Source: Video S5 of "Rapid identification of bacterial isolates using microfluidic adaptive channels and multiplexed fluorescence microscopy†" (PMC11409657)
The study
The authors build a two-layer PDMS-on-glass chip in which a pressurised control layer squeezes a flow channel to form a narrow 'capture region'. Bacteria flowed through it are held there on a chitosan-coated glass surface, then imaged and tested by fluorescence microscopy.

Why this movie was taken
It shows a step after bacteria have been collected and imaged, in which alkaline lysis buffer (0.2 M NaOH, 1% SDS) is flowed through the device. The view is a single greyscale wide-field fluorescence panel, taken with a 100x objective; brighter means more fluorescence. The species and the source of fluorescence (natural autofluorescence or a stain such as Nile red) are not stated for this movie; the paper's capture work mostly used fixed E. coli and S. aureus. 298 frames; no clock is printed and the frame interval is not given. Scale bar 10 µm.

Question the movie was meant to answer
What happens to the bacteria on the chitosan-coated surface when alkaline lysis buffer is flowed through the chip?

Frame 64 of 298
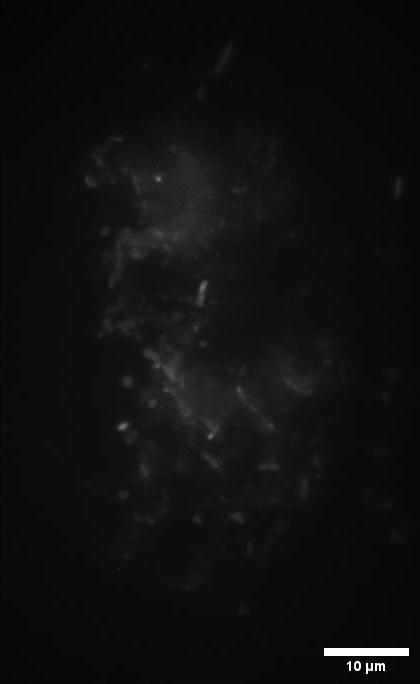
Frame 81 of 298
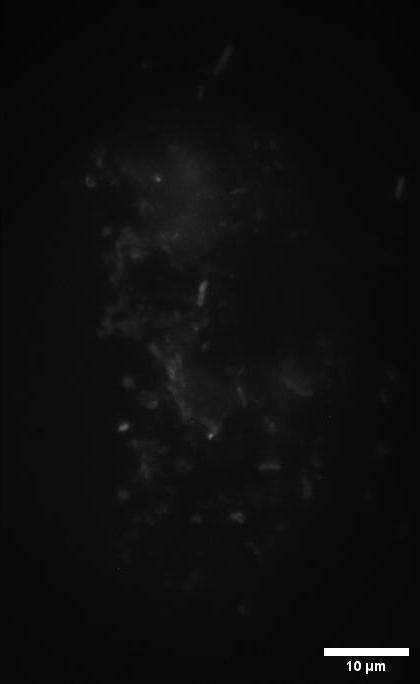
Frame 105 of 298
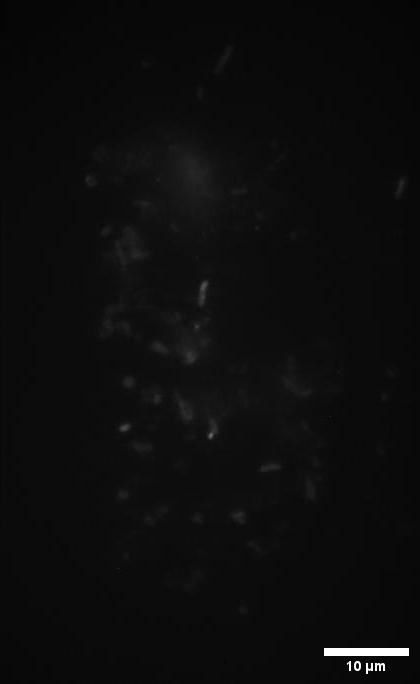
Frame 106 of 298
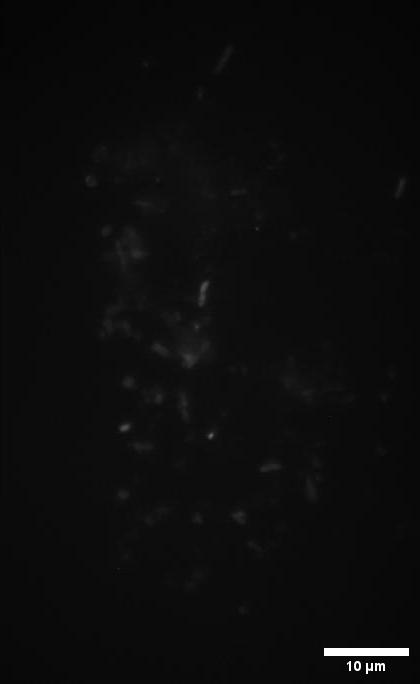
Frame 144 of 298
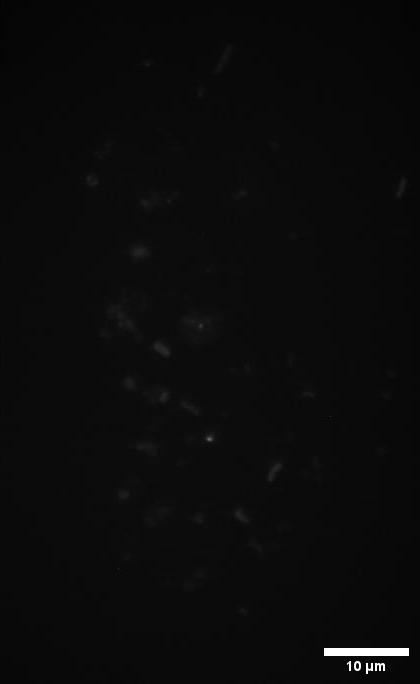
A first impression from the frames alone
The clump behaves as a soft, tethered gel that stretches, swings and tears around a bright point with a diffuse halo. Seen: the clump parts as a joined mass. Its upper remnant moves toward the central rod, swings about a bright point as a fan-like lobe at about 128, loses the lobe at 135, and remains as a point with a halo several micrometres wide until the point slips and is lost by 160. Known: alkaline SDS lysis releases long DNA and denatured protein that make lysates viscous. Inference: this may be a local lysate gel holding cell remnants together, which would be indirect evidence of lysis even though no cell bursts. Pre-existing extracellular matrix or shed envelope would look similar.

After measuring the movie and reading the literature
A bacterial clump stretches and tears while pinned
While an alkaline detergent washes captured bacteria off glass, one hazy clump stays held near a bright dot, swings downstream, draws out and loses half its mass; it looks soft and joined, but nothing shows that the detergent made it so.

In this one movie, one clump among the bacteria washed with alkaline detergent stretches and tears while held near a bright dot. That is seen. What holds the clump together, and whether the detergent matters, is untested: there is no plain-buffer, DNase, protease or z-stack run.

Between frames 91 and 98 the clump divides, and its upper piece stays below the central rod. At 127 its lobe swings from south of the dot to east-southeast in one frame. It then moves away, from 2.7 to 4.5 µm by 134, while the dot stays within about 0.4 µm. Against its position at 126 (3.6 µm) the net lengthening is only 1.26-fold. The material between dims, and at 135 the lobe is gone. A halo of about 2.6-2.8 µm radius remains. At 153 the dot slips a little, the halo shifts much further downstream, and all is lost at 160. Static patches elsewhere hold still.

A flake turning in the plane cannot lengthen and lose half its mass, so a soft or jointed mass is the simplest reading. Tilt out of plane could mimic part of it. No recoil was found along the stretch, and a 1.5 px return across it is ambiguous; 'gel' in the elastic sense is not shown.

The lysate reading is weaker. The broad haze is present at frame 1, a faint patch lies beside the dot from frame 3, and the brightening of frames 23-38 lifts an isolated rod as much as the haze. A clump in the S. aureus movie has a similar halo without lysis buffer. Against my view, haze outlasts the clump core, and the sharp fraction of the image falls by 8-10%, as lysis or defocus could cause. The buffer may also have arrived before frame 1.

I put a pre-existing multilayer aggregate, torn by flow, at about 60% and a buffer-made lysate at about 25%. The other five movies have no lysis buffer, so repetition is not testable.

The source-paper passages I read say only that lysis buffer can release trapped bacteria. Figs 3 and 5 do not show it; the other figures were not opened. The closest work I opened is on pinned bacterial flocs that stretch (PMC4538384), and neck and break (PMC4997318). Only the setting, alkaline release from chitosan, is left as new: one new case of a known kind.

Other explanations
R1. Lysate gel of DNA and denatured protein made by the buffer (first reader), about 0.25. For: known chemistry; soft mass; haze outlasts core and sharp fraction falls 8-10%. Against: haze is present at frame 1, and the brightening is not selective. Unlabelled DNA would probably be dark, and aldehyde-fixed cells would release long DNA poorly (both inference; fixation and stain are not stated for this movie).
R2. Partly defocused rigid flake or flakes tilting out of plane, about 0.12. For: wide field; the 126-127 step shortens the projection and only later lengthens it, as tilt could; net change against 126 is only 1.26-fold; the s005 halo is likely out-of-focus cells. Against: dimming gap, loss of part of the mass at 135, halo shift against point at 153. A z-stack would decide; none exists.
R3. Unconnected pieces, drift or codec artefact, about 0.03. Against: static patches hold still and summed signal is carried from south to east at 126-128.
Elastic or not: no recoil in x, an ambiguous 1.5 px in y; elasticity, and so 'gel' in the strict sense, is not shown.

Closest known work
Nearest: PMC4538384 (opened at passages). Pre-formed bacterial flocs stick to a pillar and are sheared into streamers; one tracked point is immobile, the other displaced, stretch about 3, recoverable. Same: aggregate held at one point and drawn downstream. Differs: no detergent; tracer beads; elasticity shown.
PMC4997318 (opened at passages): streamers creep, neck and break locally, with recoil when flow stops. Same: lengthening, then a tear. Differs: no lysis; recoil measured.
PMC10710452 (opened at passages): DNA released by prophage-driven lysis promotes streamers. Same: lysis DNA as binder under flow. Differs: biological lysis, genetic evidence.
PMC3179955 (opened at passages): DNA haloes around lysed E. coli in agarose. Same: halo around a remnant. Differs: DNA stain, no flow.
Abstract openings only: PMC3614036 and PMC5133902 (NaOH/SDS ghosts), PMC4999026 (lysis seen by viscosity).
Left as new: only the setting, a single captured clump under alkaline SDS release from chitosan.

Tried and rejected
Recoil: none in x; ambiguous 1.5 px in y. Selective brightening of haze over frames 23-38: not found, although haze/core and the sharp fraction drift towards haze over frames 1-70. Halo as blur of the dot itself: rejected against two other spots; blur from out-of-focus cells is not excluded. Rise of signal in the south box at 135 (370 to 1,935): explained by a one-level drop in the background estimate (my arithmetic). Rod linked to clump: the rod slips 6.7 px at 120 and leaves about 129, but distant places change at 120 too, so no link is needed. s005 motion control: two patches hold to 0.3 px; the clump patch holds until 90 but gives a false 24-32 px shift at 105-109, most likely from newly arrived bright cells, so its late value is not used.

